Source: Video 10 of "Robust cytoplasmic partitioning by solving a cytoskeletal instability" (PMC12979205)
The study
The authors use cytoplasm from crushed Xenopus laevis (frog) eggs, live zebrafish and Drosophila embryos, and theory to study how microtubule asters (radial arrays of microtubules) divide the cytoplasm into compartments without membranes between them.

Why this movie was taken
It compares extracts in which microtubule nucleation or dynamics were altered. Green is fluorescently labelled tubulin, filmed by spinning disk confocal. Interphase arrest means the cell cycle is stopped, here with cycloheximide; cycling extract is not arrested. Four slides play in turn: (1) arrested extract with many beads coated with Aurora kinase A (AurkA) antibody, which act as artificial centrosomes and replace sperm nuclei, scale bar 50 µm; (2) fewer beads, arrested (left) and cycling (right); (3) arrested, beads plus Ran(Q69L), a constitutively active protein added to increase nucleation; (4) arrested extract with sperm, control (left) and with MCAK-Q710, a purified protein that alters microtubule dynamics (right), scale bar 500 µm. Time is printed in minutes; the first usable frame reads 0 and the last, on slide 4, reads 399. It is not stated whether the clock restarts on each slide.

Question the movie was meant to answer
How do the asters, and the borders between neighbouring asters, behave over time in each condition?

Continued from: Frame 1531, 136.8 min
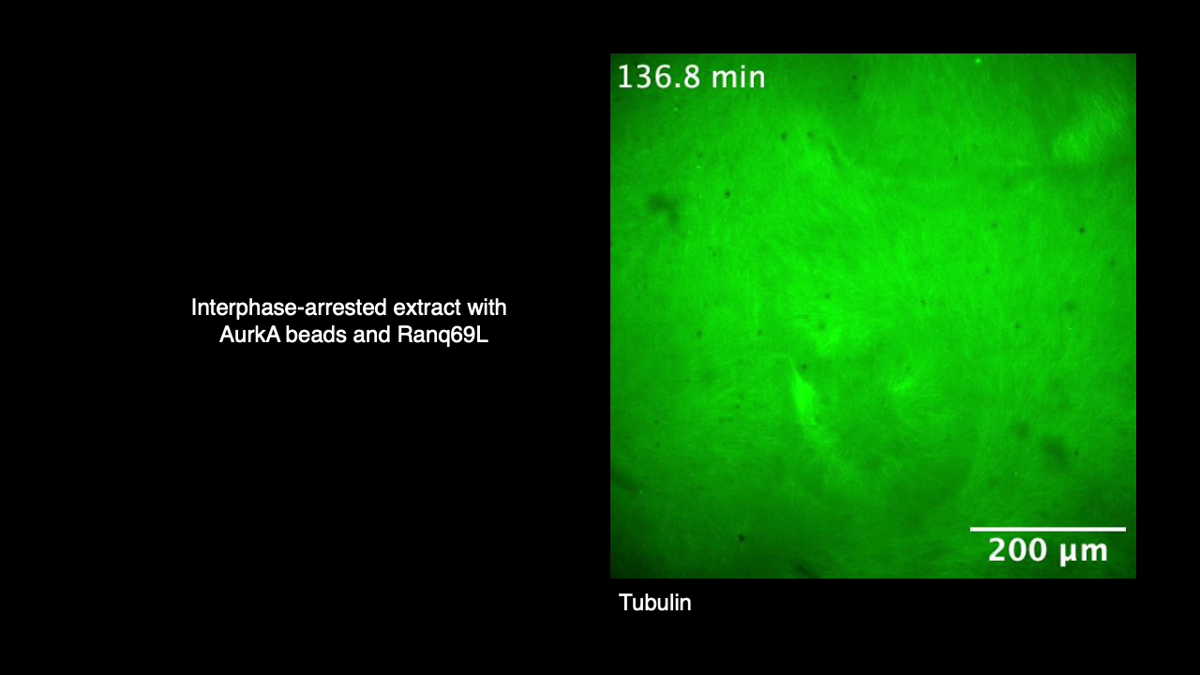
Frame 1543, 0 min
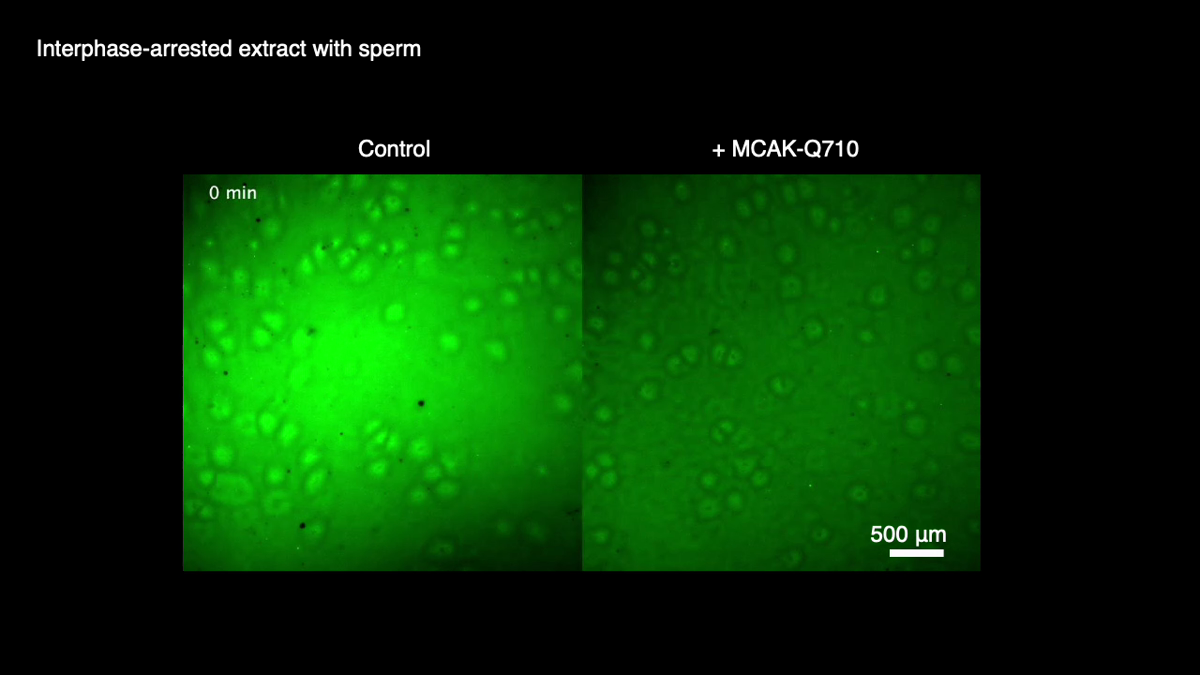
This is another new experiment, and it begins before most asters have met. Sperm now supply the centrosomes, along with DNA that can build nuclei. In both arrested extracts, discrete asters roughly 100–250 µm across sit in broad stretches of cytoplasm, so much of their expansion and first contact may still lie ahead.

MCAK is a kinesin-13 that strips tubulin from microtubule ends and promotes catastrophe. In bead asters in egg extract, MCAK-Q710 slows expansion, with velocity dropping from about 20 to 13 µm/min at a critical dose, and higher doses leave most asters arrested and small (PMC5207775). It should leave fewer microtubules to seed new ones, which could also slow invasion, but the asters here are not clearly smaller at zero. Control asters mostly have tubulin-rich centres, while many treated ones look like rings around a dim spot, perhaps a nucleus or a region with less polymer. Dim rims surround asters in both, possibly from local tubulin depletion. In both, some close pairs share a dim line, perhaps a young border. Uneven illumination limits comparison of total polymer.

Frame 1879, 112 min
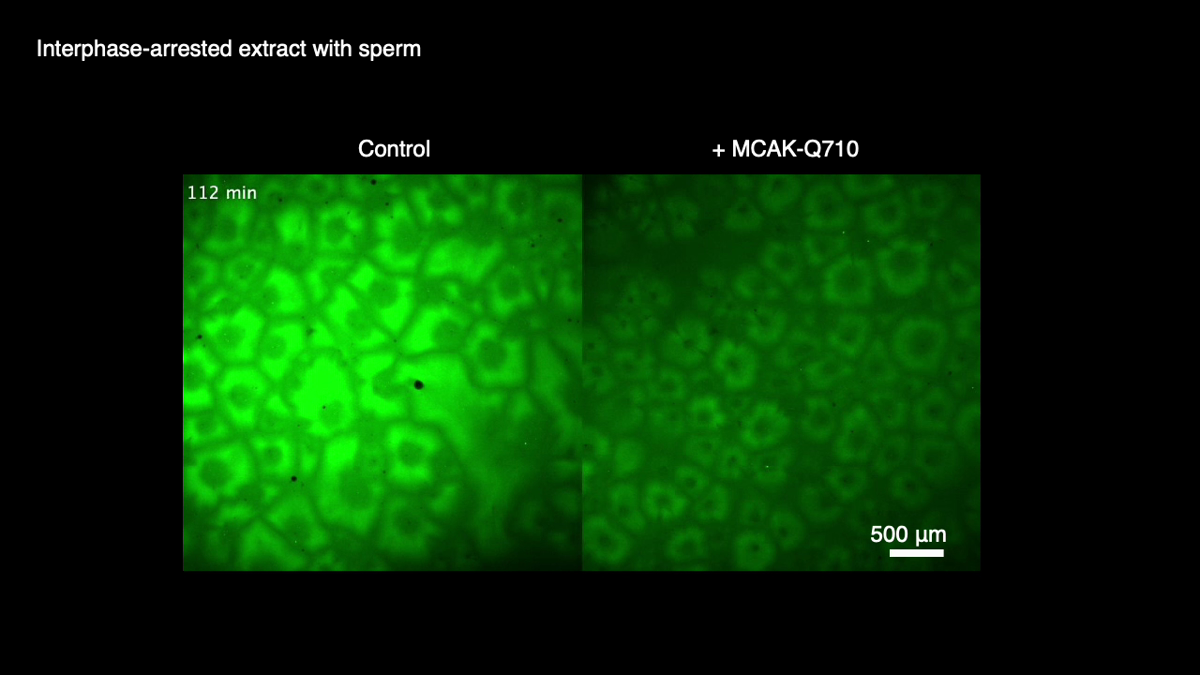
The control asters first divide the cytoplasm into compartments, then the pattern coarsens, while MCAK-Q710 leaves a finer pattern that changes less. Both fields fill with abutting, roughly polygonal asters by 20 min, so the treated microtubules still support expansion and first contact.

Control borders sharpen steadily from about 30 min into dim lanes, probably where polymer is sparse, and are most extensive at about 80–90 min. By 112 min many compartments reach about 400–500 µm, larger and fewer than at 20 min. Irregular, confluent patches and a smeared, swirled zone suggest that some asters have merged with or invaded neighbours, although flow may contribute.

Treated asters develop lobed margins by 56 min, recalling the finger-like interface deformations that the study shows in another arrested extract during invasion. They then mostly round into rings, many about 250–350 µm across, with broad dim gaps. Many keep their positions from 74 min, and their borders are still gaining contrast at 112 min. More catastrophe probably limits the polymer available for branching and invasion at contacts.

Control asters now have dim centres too, so that feature is not specific to treatment. Organelles or nuclei could occupy them: in the study's arrested extract with both labelled, nuclei cluster inside lipid-rich compartments.

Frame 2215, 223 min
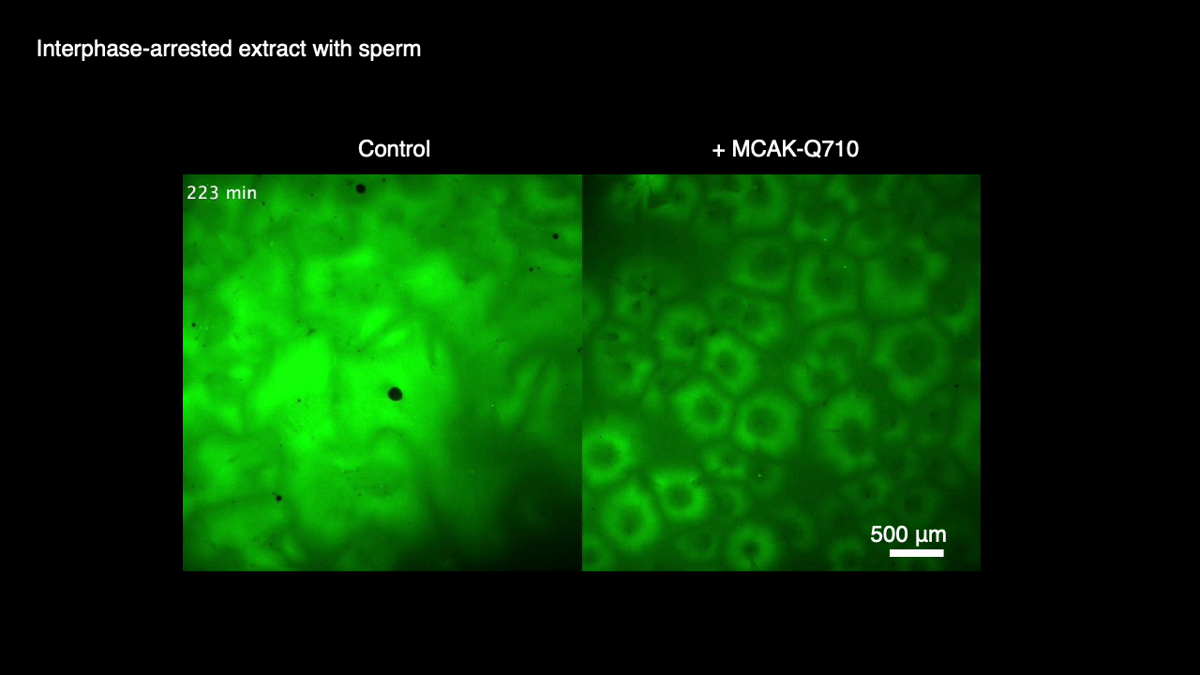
The control asters lose their compartments, while the treated asters grow larger and keep theirs. Control lanes still outline much of the field at 130 min, then fade steadily, fastest after about 150 min; by 223 min only about a quarter of their peak extent remains, and mottled, confluent polymer shows few recognisable centres. Invasion or interpenetration probably spreads between neighbours. A dark mark drifting about 200 µm shows that flow may contribute too, and a focus shift could hide some remaining structure.

With MCAK-Q710, lobed asters fill out into smoother rings, some widening from about 400 to 600 µm, or roughly 1 µm/min in radius. Narrow dim lanes sharpen where large asters meet, and most of these stay separate. Some small asters between them shrink or fade, and one outline now encloses a group of several dim spots, perhaps nuclei gathered into one compartment: in the study's arrested extract with labelled nuclei, they cluster as asters invade. The treated pattern therefore also coarsens, but later and without general loss of borders. Faster microtubule turnover probably weakens branching into a neighbour enough to slow invasion without stopping growth.

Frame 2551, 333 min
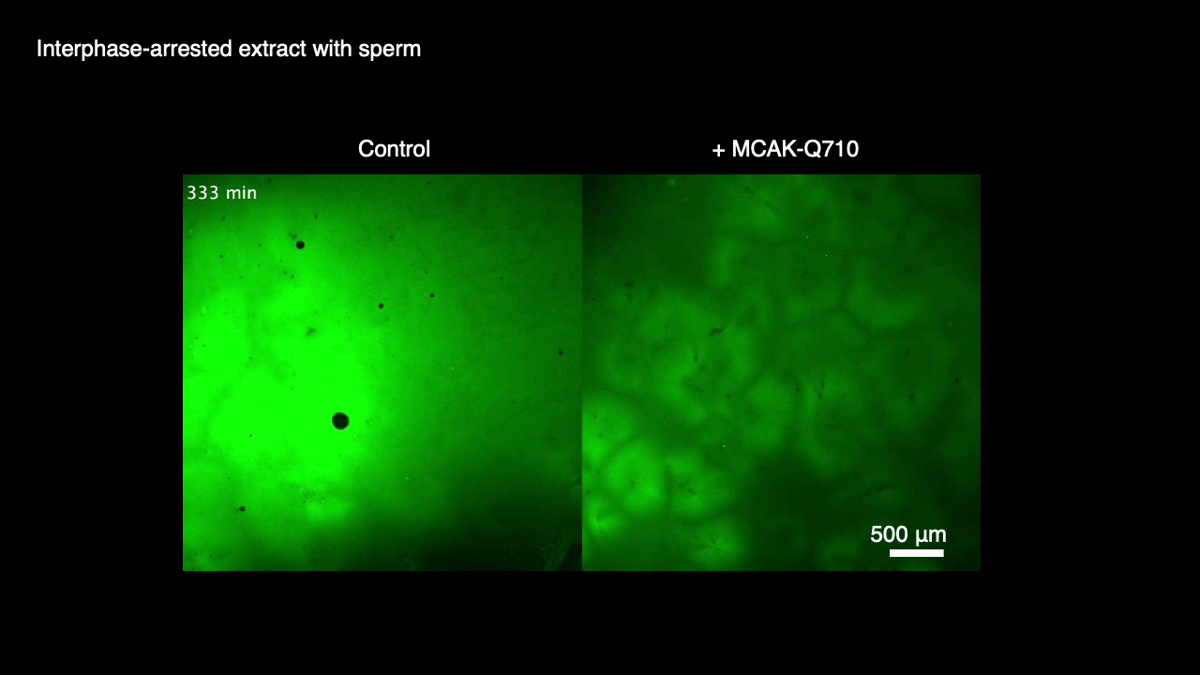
The control cytoplasm loses its remaining compartments and flows, while the MCAK-Q710 asters hold their borders longer, then begin losing them. In the control, mottled patches blur from 241 min, lanes reach their lowest extent by about 280 min, and only faint outlines survive by 297 min. Most dark inclusions drift together, leftward and downward, at roughly 3–8 µm/min. One speeds up from about 10 to 23 µm/min, yet a nearby one moves at only 7–14 µm/min and a third hardly at all. Such uneven motion suggests flow that differs with depth or place. A now-connected network contracting through dynein, as stabilised microtubule networks do in egg extract (PMC4764591), is possible but not shown, because inclusions on the far side move the same way rather than inward. Transport may therefore erase structure alongside invasion.

Treated rings stay distinct until about 277 min, widening and pressing together. They then lose contrast, and many outlines open into shared, irregular patches by 333 min, so MCAK-Q710 seems to delay coarsening rather than prevent it. Lanes still separate some asters, in a few of which radial texture now reaches into formerly dim centres. Faster turnover probably still slows invasion. The treated panel's overall brightness flickers, so only border contrast is reliable here, and defocus or ageing extract could also lower it.

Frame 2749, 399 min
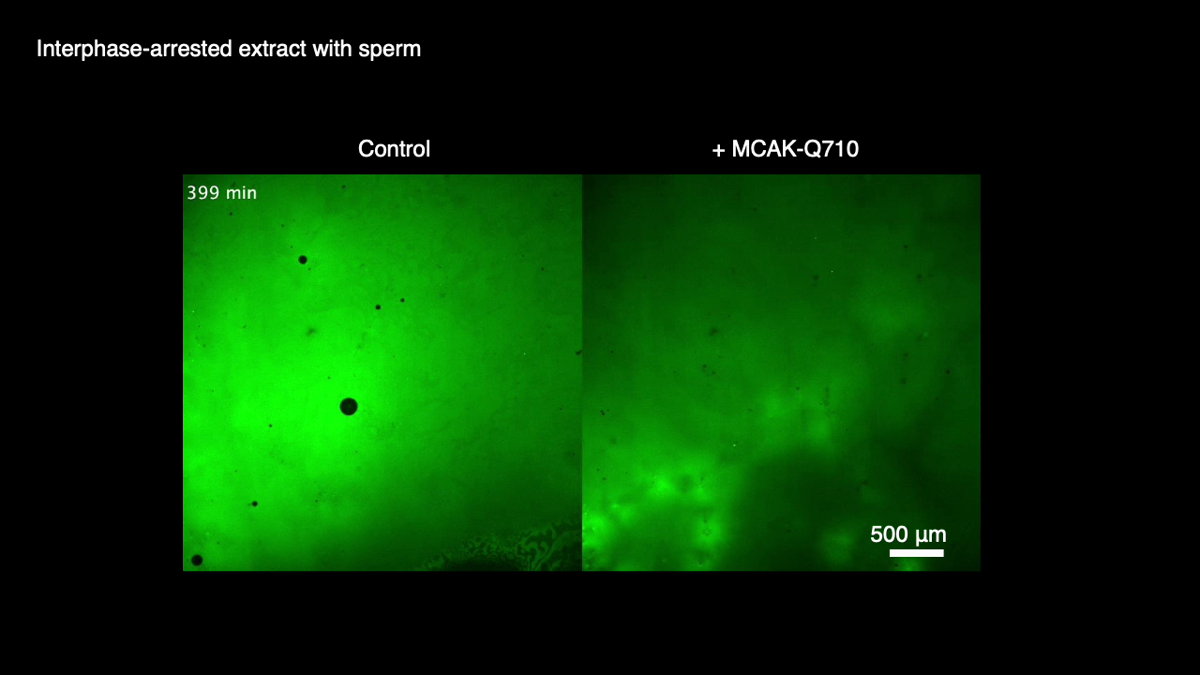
The MCAK-Q710 extract now loses nearly all its compartments, so the treatment delays loss of the pattern rather than preventing it. Outlines fade across most of the field by about 366 min, and the last lanes, between the most tubulin-rich asters, fill in by 388 min. At 399 min, blurred polymer-rich clumps and weak patches remain in nearly even tubulin. Dark marks in the middle barely move, so large-scale flow explains this poorly. Nor does any aster visibly advance, so interpenetration or microtubule loss as the extract ages fits better than invasion by one winner; defocus may add blur.

The control's last outlines vanish and its flow nearly stops. Several inclusions now creep at about 0.5–4 µm/min toward a common region, but one near the margin moves away at a similar speed. That is compatible with weak contraction of a connected network, perhaps by dynein, but also with slow residual flow as the extract settles. The granular texture spreading at the margin could be extract retracting or deteriorating.

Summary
Centrosome-like beads or sperm organise microtubule asters in cytoplasm without cell membranes. Nucleation and growth expand each aster; overlap factors and turnover at contacts probably decide whether a border holds.

- Crowded beads, arrested: beads gained dense tufts until about 26 min, then became regularly spaced, open asters by 38–55 min. Outlines gave way to a mesh at 81–82 min in one step that looks like a focus shift; bead centres were still apart at 101 min.
- Fewer beads: the cycling extract dispersed its asters twice, by 24 and 103.5 min. A granular mesh preceded dispersal each time (peaking at 17–20 min, then 99–100.5 min), probably following Cdk1 activity. Two central arrested asters stayed separate to 112.5 min.
- Ran(Q69L): one aster's edge advanced at roughly 1.5–2.5 µm/min until 79 min, stalling on one side. The network was nearly even at 118.8 min, while a new ring's dim border advanced at about 4 µm/min to 136.8 min.
- Sperm, arrested: control asters abutted by 20 min, had their most extensive borders at 80–90 min, coarsened by 112 min and lost most compartments by 223 min. MCAK-Q710 asters coarsened later, kept many borders to about 277 min and lost nearly all by 399 min.

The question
The movie answers this partly. Arrested borders are temporary: sperm control compartments are clear at 112 min, mostly gone by 223 min and absent at 399 min. MCAK-Q710 delays that loss, consistent with faster turnover weakening invasion and with its known slowing of aster growth (PMC5207775). With Ran(Q69L), an advancing edge through 79 min shows invasion most directly, but no matched control isolates Ran's effect. Cycling asters reset before lasting fusion appears (93–108 min), yet their arrested partners also stay apart, so this pair does not show that cycling preserves borders. Crowded beads show durable centres, not durable borders. Late flow, defocus or ageing could mimic fusion, unsteady display brightness prevents comparison of total polymer, and single fields leave reproducibility unknown.

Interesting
1. Hollow asters. Dim centres appear with Ran(Q69L) at 0 min and in both sperm extracts by 112 min. Polymer may shift outward through branching and minus-end release, or nuclei and organelles may exclude it; another arrested extract in the study shows nuclei clustering inside lipid-rich compartments. The pattern is clear, the cause uncertain. Image DNA, membranes and EB1 comets, and deplete augmin.

2. Flow as compartments fade. Most control inclusions drift together at about 3–8 µm/min between 241 and 333 min, one at up to 23 µm/min, then slow to about 0.5–4 µm/min by 399 min. Loss of borders may connect the network so that dynein can contract it, as in stabilised microtubule networks (PMC4764591). I am fairly sure of the flow, but not that it is contraction, because it converges only weakly and late. Inhibit dynein, and separately actomyosin, while tracking beads at several depths in sealed chambers.

3. A mesh before each reset. In cycling extract a granular mesh filled the field before each dispersal, about 80 min apart, while the arrested partner showed none. In the first round it crossed the field within about 5 min. It may mark a Cdk1 wave that briefly changes microtubule turnover everywhere. Small asters reappeared near several old sites by 112.5 min, so beads may keep nucleating factors through the cycle. I am sure of the mesh, less of its cause. Image a Cdk1 sensor, EB1 and γ-tubulin together.

